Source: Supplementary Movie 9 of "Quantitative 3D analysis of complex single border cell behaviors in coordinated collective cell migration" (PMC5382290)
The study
The authors film border cell clusters (border cells around two central polar cells) migrating between nurse cells in cultured, wild-type Drosophila egg chambers, and build software to segment, track and measure each cell in 3D.

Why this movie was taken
It illustrates software detection of cluster external protrusions. It is a computed 3D reconstruction, not raw fluorescence. Source stacks used PH-GFP (cell membranes) and histone-RFP (nuclei); the exact genotype is not given. Surface colour is cell identity; in the paper's related figures polar cells are grey, nuclei can be drawn in black, and a meshed surface marks a detected protrusion, coloured by the cell making it. Detection is by shape: parts of the cluster removed by a morphological opening with a ball. Large white box: imaged volume; small tilted box: apparently a second view (unlabelled). Stacks were taken every 1-1.5 min; no clock or scale bar. The text cites movies 9 and 10 inconsistently, so the number follows caption and file order.

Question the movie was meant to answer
Where and when does the cluster form external protrusions, and which cells make them?

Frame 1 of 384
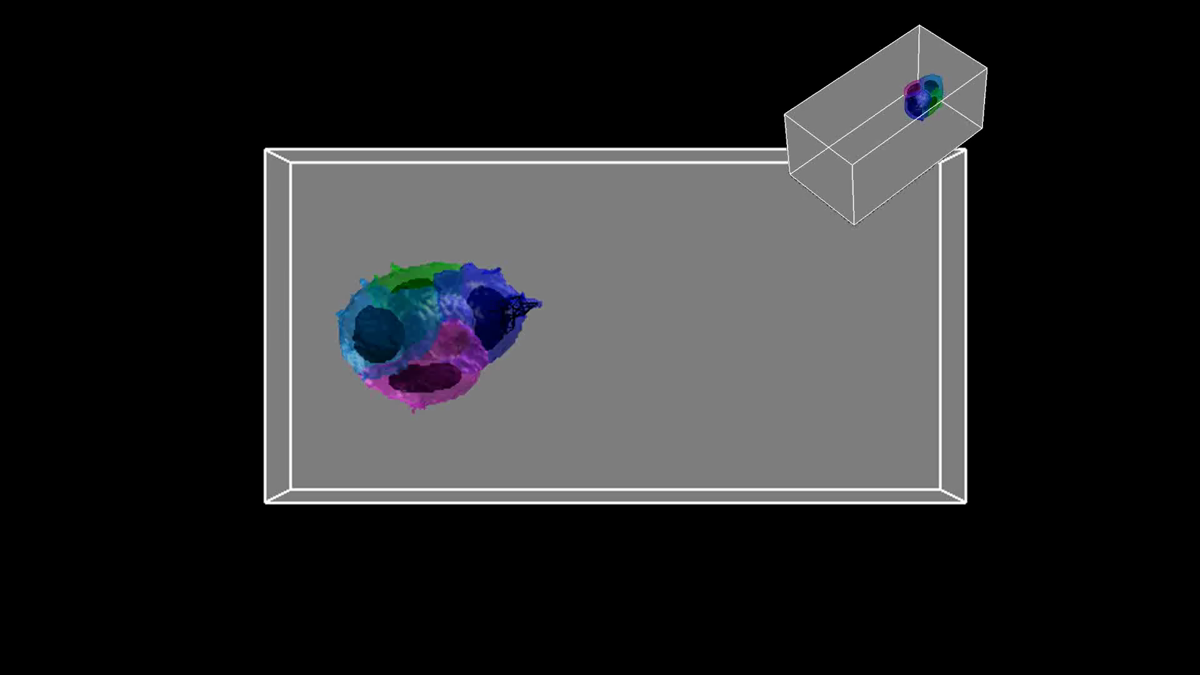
A border cell cluster is a small migrating collective: motile outer border cells carry two non-motile polar cells at their centre. In the fly ovary, polar cells secrete Unpaired, which switches on JAK/STAT and makes neighbouring follicle cells motile. The cluster then squeezes between nurse cells toward the oocyte, which supplies ligands for the receptors PVR and EGFR. Higher receptor signalling at the front raises Rac activity and drives actin-rich protrusions, while E-cadherin grips the nurse cells and helps stabilise the leading direction. The reconstruction asks which cells extend protrusions, where and when; the nurse cells are present in life but not drawn.

Here the cluster is compact and already polarised. At least four outer cells fit tightly together with their nuclei spread around the group, and one cell at the tapered end extends a short, pointed protrusion, the only meshed one in view. It points along the long open part of the imaged volume, so this cell is probably the leader and that direction probably leads to the oocyte; later movement must confirm both. Its nucleus lies just behind the protrusion's base. The other cells bear only tiny unmeshed spikes, which could be fine membrane extensions or segmentation roughness.

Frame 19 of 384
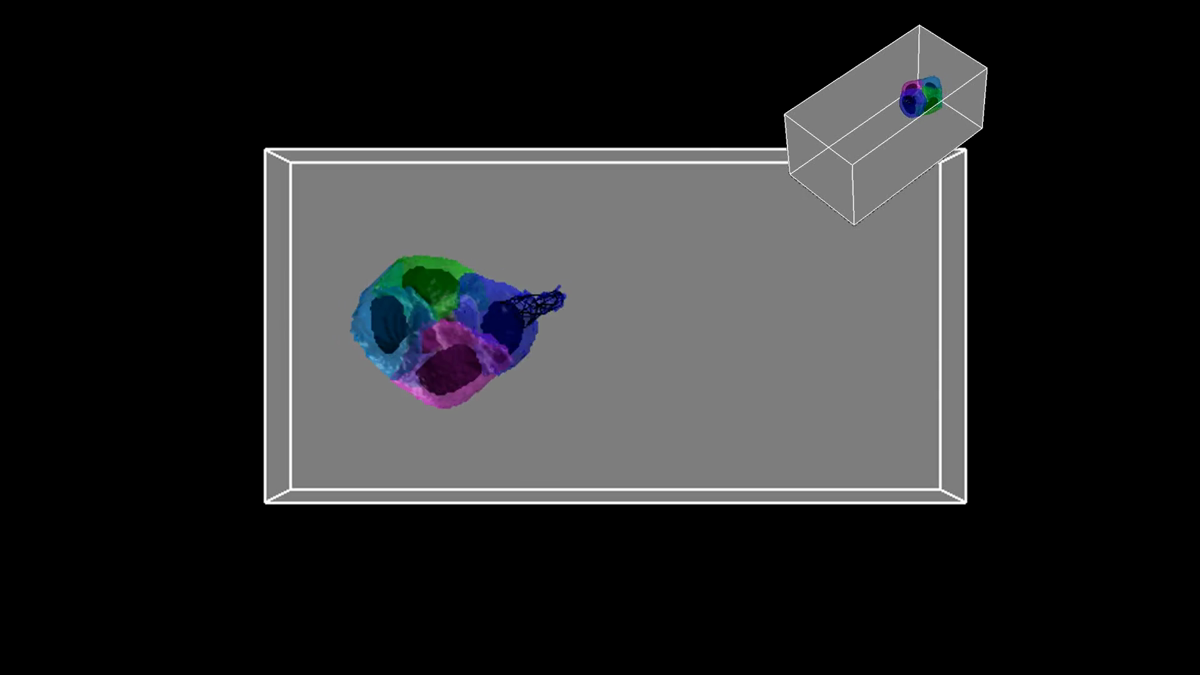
The leader cell is strengthening its hold on the front: its protrusion lengthens first, then thickens and ends in a blunter tip, and it is still the only one detected. Repeated frames mean this covers only a few stacks, probably a few minutes. Such growth fits Rac-driven actin assembly, with the thickening perhaps cytoplasm flowing in behind it as E-cadherin grips nurse cells, though neither molecule is imaged.

The body begins to follow. The leader's nucleus and the cluster's rear both shift slightly forward, supporting the leader assignment, but the tip gains more ground than the body, so extension outpaces advance.

The followers also move around one another. The rear cell withdraws from the near face, and the two flanking cells now meet there between it and the leader. This could be slight rolling of the cluster or local contact remodelling. Most of the followers' tiny spikes have gone, so they were brief extensions or segmentation roughness rather than sustained protrusions.

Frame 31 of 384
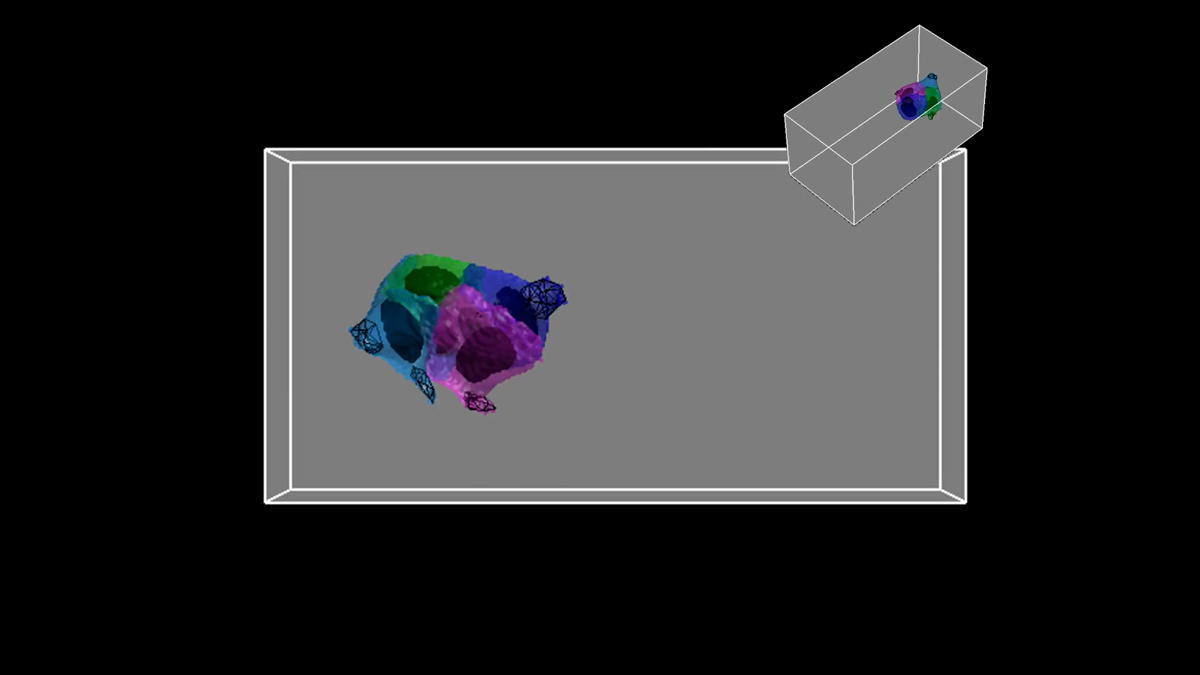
The cluster has moved from a single detected protrusion to all four visible cells probing or holding their surroundings, while its body catches up with the leader's tip. Each stack is held for about six frames, so this is two steps, roughly 2-3 minutes. The rear cell gains two detected protrusions first; then one flanking cell gains a pointed one to the side, and the tilted view shows another on the other flanking cell, hidden behind the group in the main view.

The leader's tip barely advances as its protrusion becomes stubbier, yet the leader's, rear and flanking nuclei shift forward. That fits a front anchored on nurse cells while the body is pulled or pushed up behind it, though force is not measured. The first flanking cell moves furthest, spreading over the near face and partly covering the leader's nucleus, so the cells are also rearranging or the cluster is rolling.

The rearmost protrusion may be a trailing tail: its tip stays near the old rear edge as the nucleus moves away. The pointed side extensions look more like exploratory protrusions; shape-based detection cannot distinguish the two.

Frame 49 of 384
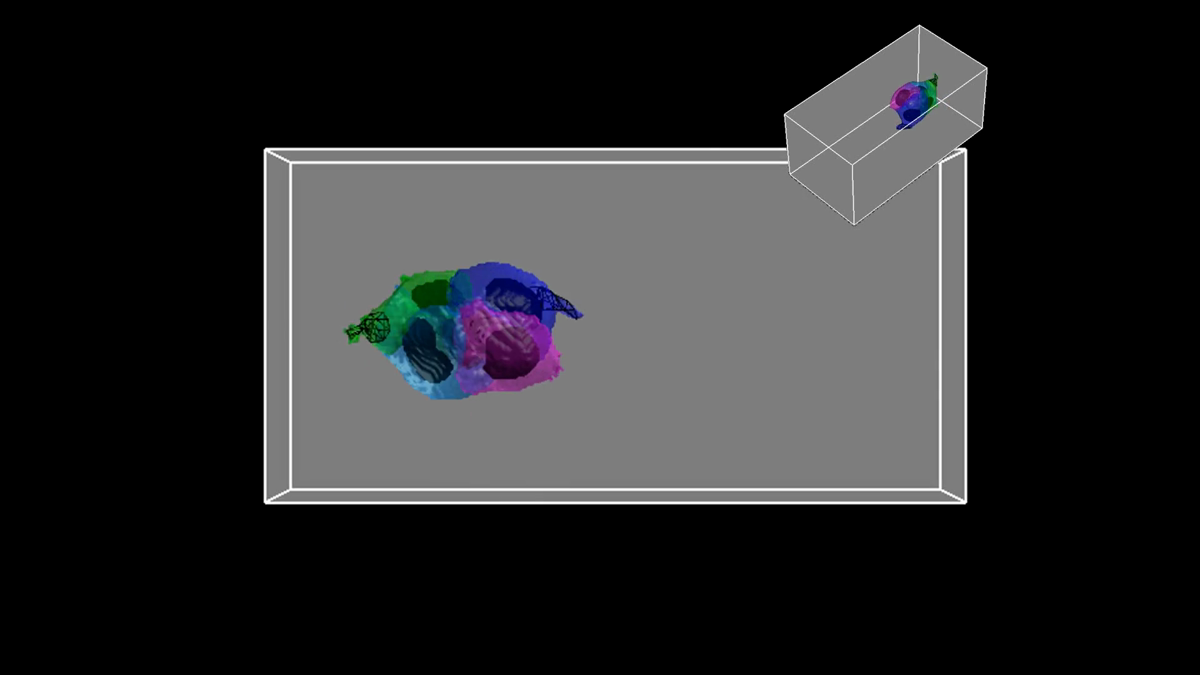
The cluster goes through a round of competing protrusions and returns to one at the front and one at the rear. Over three steps (roughly 3-4.5 minutes), the rear cell first throws out a long side arm, which thins into a beaded thread and is gone by the end, along with its other protrusions. Such brief arms are probably exploratory ones that failed to gain a lasting hold. The leader shortens its protrusion meanwhile, then re-extends it as a narrow, pointed one past its earlier tip.

The rear extension lengthened backward before disappearing, which weakens my passive-tail reading. A flanking cell now owns a protrusion at nearly the same place, so either the cells exchanged the rear position or the segmentation reassigned the extension.

The rear nucleus and the other flanking cell's nucleus advance while the leader's slips slightly back, bringing that flanking cell almost abreast of it. Rearrangement or rolling therefore outweighs clear advance of the whole group.

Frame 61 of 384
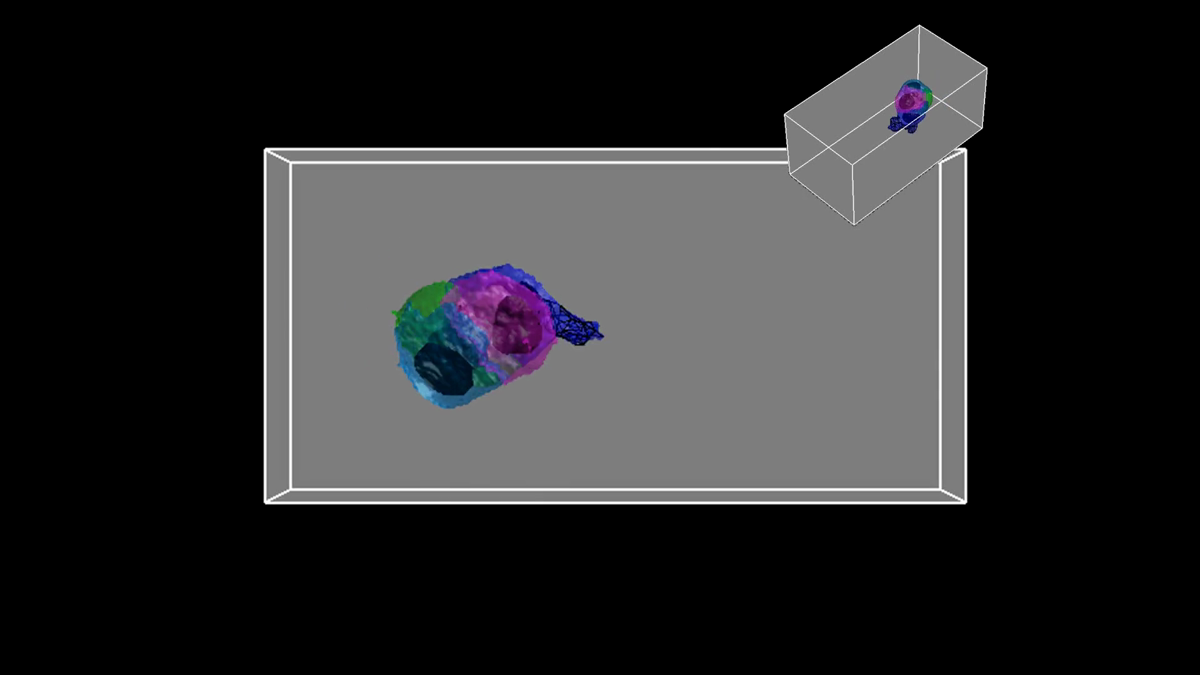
The cluster drops its rear protrusion and puts its detected outgrowth back into the leader, while the body becomes more compact. In the first of two steps (roughly 2-3 minutes in all), the flanking cell's rear extension vanishes and the body's rear edge behind it moves up as well, so that site did not become a lasting hold despite involving two successive cell labels. Meanwhile the leader's narrow protrusion becomes longer and thicker; the tilted view shows two lobes. The return to one protruding cell fits guidance favouring the front: in other work, border cells are coupled by E-cadherin contacts and peripheral actomyosin cables, and Rac activity at one cell's cable restrains protrusion in the others (PMC9556596).

The leader's tip and the trailing edge both advance at both steps, the trailing edge more at the first as the extension withdraws, so the cluster shortens by about a tenth. The rear cell's nucleus moves clearly forward only at the second step. Rear release thus accompanies front extension, with the rear cell's nucleus following; that fits pulling from an anchored front or contraction at the back, neither of which is measured.

The forward flanking cell shifts across the leader, hiding its nucleus, as the rear cell's nucleus moves sideways the other way. Turning of the cluster probably contributes, so being abreast of the leader has not yet meant taking over its role.

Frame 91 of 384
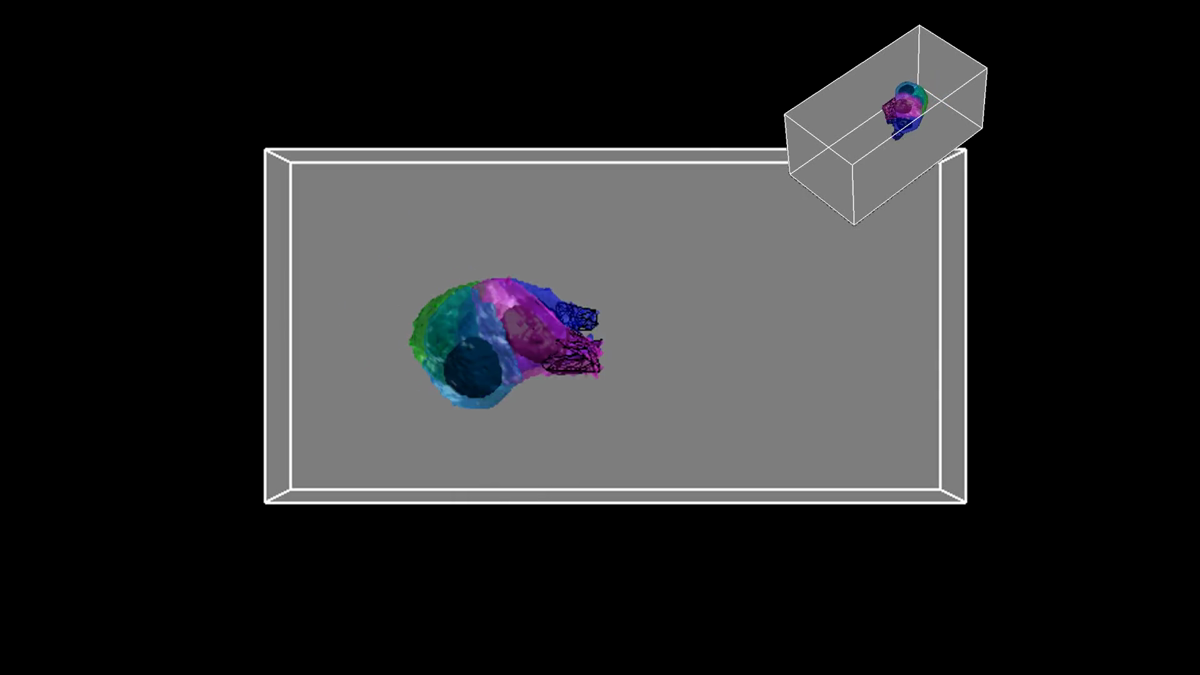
Front leadership is becoming shared: the forward flanking cell builds its own protrusion beside the leader's. Over five steps (roughly 5-7.5 minutes), the leader's protrusion shortens and blunts while the flanking cell's grows from a small bump, already detected at the first step, briefly outreaches it, then broadens as the leader's thickens again. Moving abreast of the leader therefore did precede a challenge for its role. Because the newcomer grows gradually, a real protrusion is likelier than a simple relabelling, though the segmentation may still misplace the boundary between the two.

A small patch is also detected for that first step alone, on the near face where the flanking cell meets its rear neighbours. Its owner is unclear, and it did not become an arm.

The flanking cell's nucleus lengthens and tilts toward its protrusion, as if drawn into the narrowing front. Probably its exposure to guidance ligands now raises its Rac activity, weakening the leader's monopoly; neither is imaged.

The foremost tip ends almost where it began, while the rear nucleus and trailing edge move forward, mostly early on. The body is therefore catching up during the contest, without net gain at the front.

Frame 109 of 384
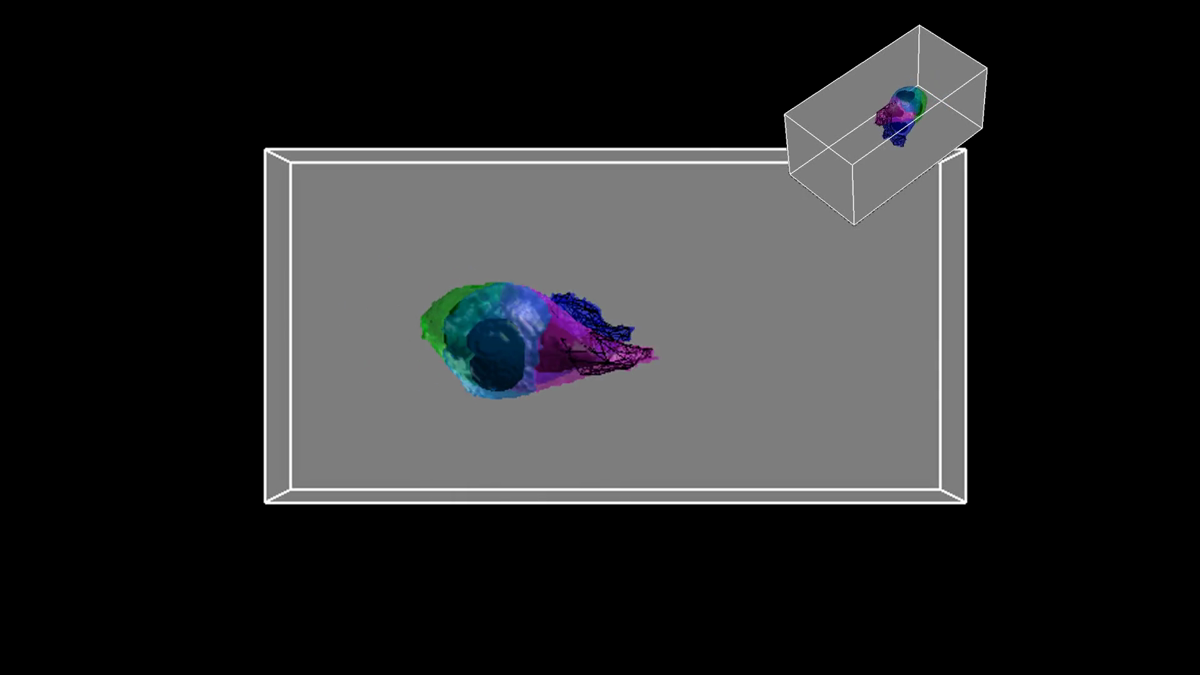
The forward flanking cell takes the lead from the original leader, and the contest now yields net advance. Over three steps (roughly 3-4.5 minutes) it first sends out a thin, pointed tip past its rival's, then keeps extending until a broad-based, tapering protrusion forms the cluster's foremost point. The old leader does not retract: its protrusion also advances and more of the cell is detected as protruding, but its tip stays behind. The tilted view shows two separate forward arms, possibly entering neighbouring gaps between nurse cells. Probably both cells receive enough guidance signal to sustain Rac activity, so followers are not fully suppressed.

The original rear cell, now the follower with the large near-face nucleus, moves forward and spreads over the new leader's rear, covering part of its nucleus. The other flanking cell now forms the trailing edge, so the cells have also exchanged the rear position. The trailing edge barely moves until the last step, as the cluster becomes slimmer. Front extension followed by rear release fits traction from a front gripping nurse cells, though force remains unmeasured. No rear protrusion is detected, so outgrowth is now focused forward.

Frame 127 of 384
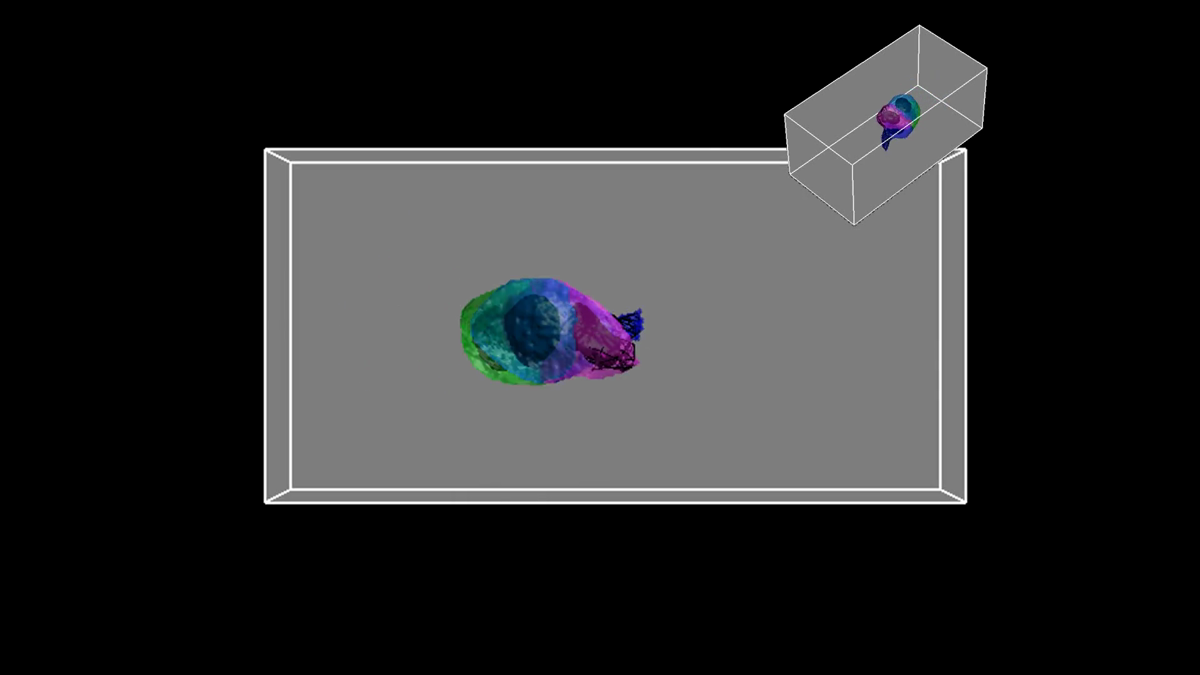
The cluster now shortens onto ground its front had already reached, and the new leader's advantage proves brief. Over three steps (roughly 3-4.5 minutes), that cell's tip pulls back, partly re-extends with a broad, angular end, then blunts. Its nucleus moves forward into the former protrusion, so cell body refilling the arm, as well as retraction, explains the smaller detected region.

The old leader keeps its hold by narrowing its broad arm to a slender one. The two tips finish nearly level, and in the tilted view the old leader's is the clearer arm, so my last note's handover was temporary. Perhaps both still receive enough guidance signal that neither excludes the other.

The trailing edge advances at every step, but the large follower nucleus surges only at the last, while the foremost tip ends slightly behind where it began. This fits rear contraction, probably by myosin II, against a front still gripping nurse cells, though neither is imaged.

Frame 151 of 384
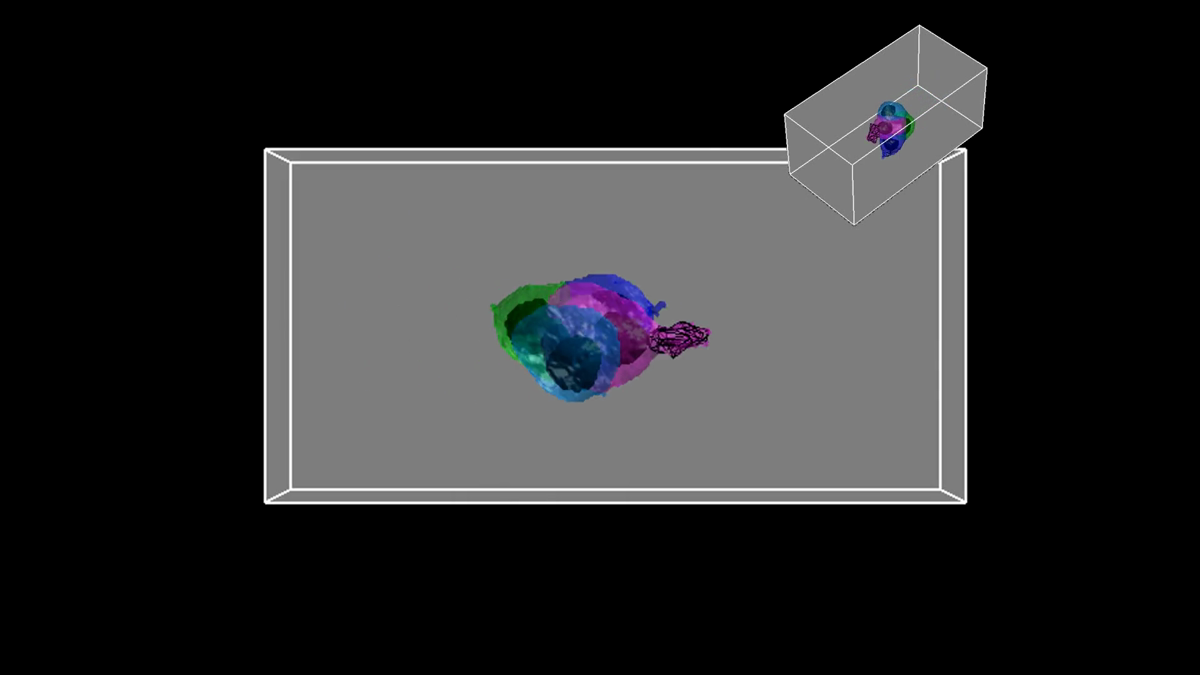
The two front cells now take turns rather than sharing the lead. Over about four steps (roughly 4-6 minutes), the forward flanking cell first loses its detected protrusion as its nucleus moves up behind a broad, blunt edge, while the original leader lengthens and thickens its slender arm. The flanking cell then sprouts a fine, undetected spike, which by the last step is a thick protrusion and the cluster's foremost point. At that step the old leader's arm collapses to a small hook; the tilted view shows its nucleus in a rounded body near the arm's former base, so the cell body has probably partly refilled the arm.

This alternation weakens my suggestion that neither cell excludes the other. Rac-dependent restraint between neighbours could produce it, as could separate, unsynchronised cycles of extension and retraction.

The trailing edge advances mainly in the middle steps, so the body is following. The large follower nucleus shifts forward and sideways while the nucleus of the other flanking cell, now the rearmost cell, emerges opposite, suggesting that the cluster also rolls.

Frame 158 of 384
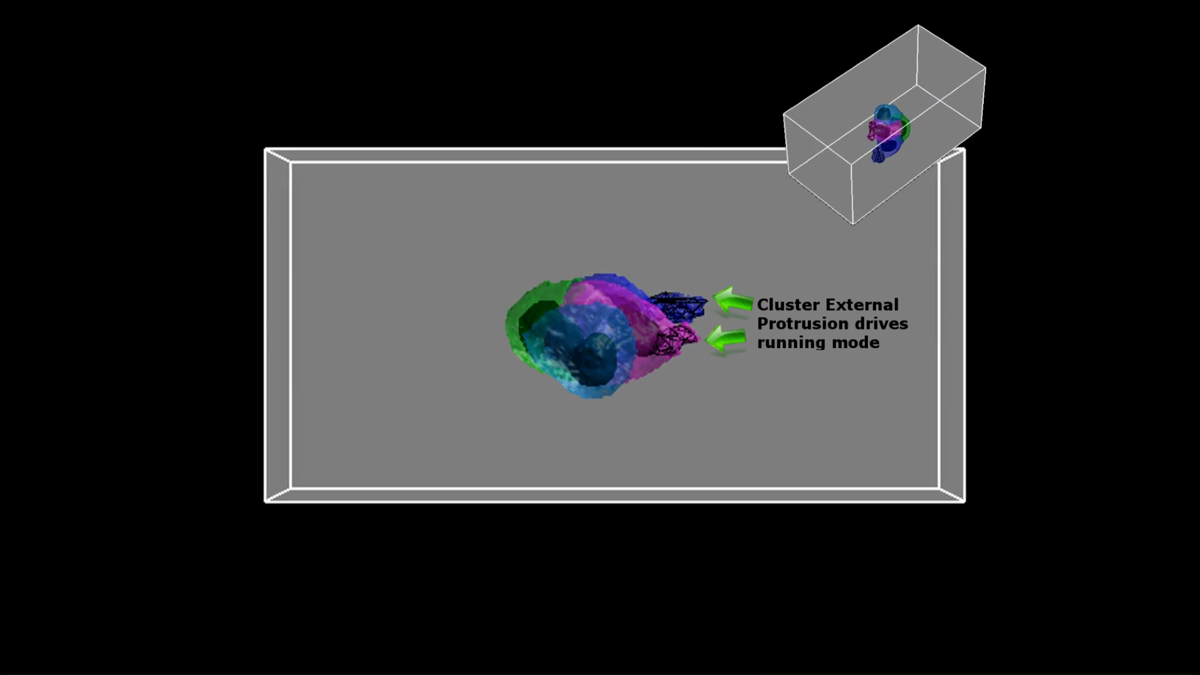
The cluster now advances as a unit behind two front arms. In one step (roughly 1-1.5 minutes), the original leader's hook becomes a thick protrusion, while the flanking cell's arm shortens as its nucleus and body move up behind it. The tips finish nearly level, no further forward than before. Meanwhile the trailing edge and the visible nuclei all shift forward, so this is mainly translocation rather than rolling.

The authors' label reads "Cluster External Protrusion drives running mode", running presumably meaning directed travel as opposed to rotating or shuffling in place. The coordinated advance fits that: two anchored arms could share traction while myosin II shortens the rear. The timing is a correlation, though, and does not show that the protrusions cause the movement.

The turn-taking in my last note was at most brief. The old leader regains an arm about a quarter of the body's length within one stack, so growth was very fast, or segmentation had missed a thin arm.

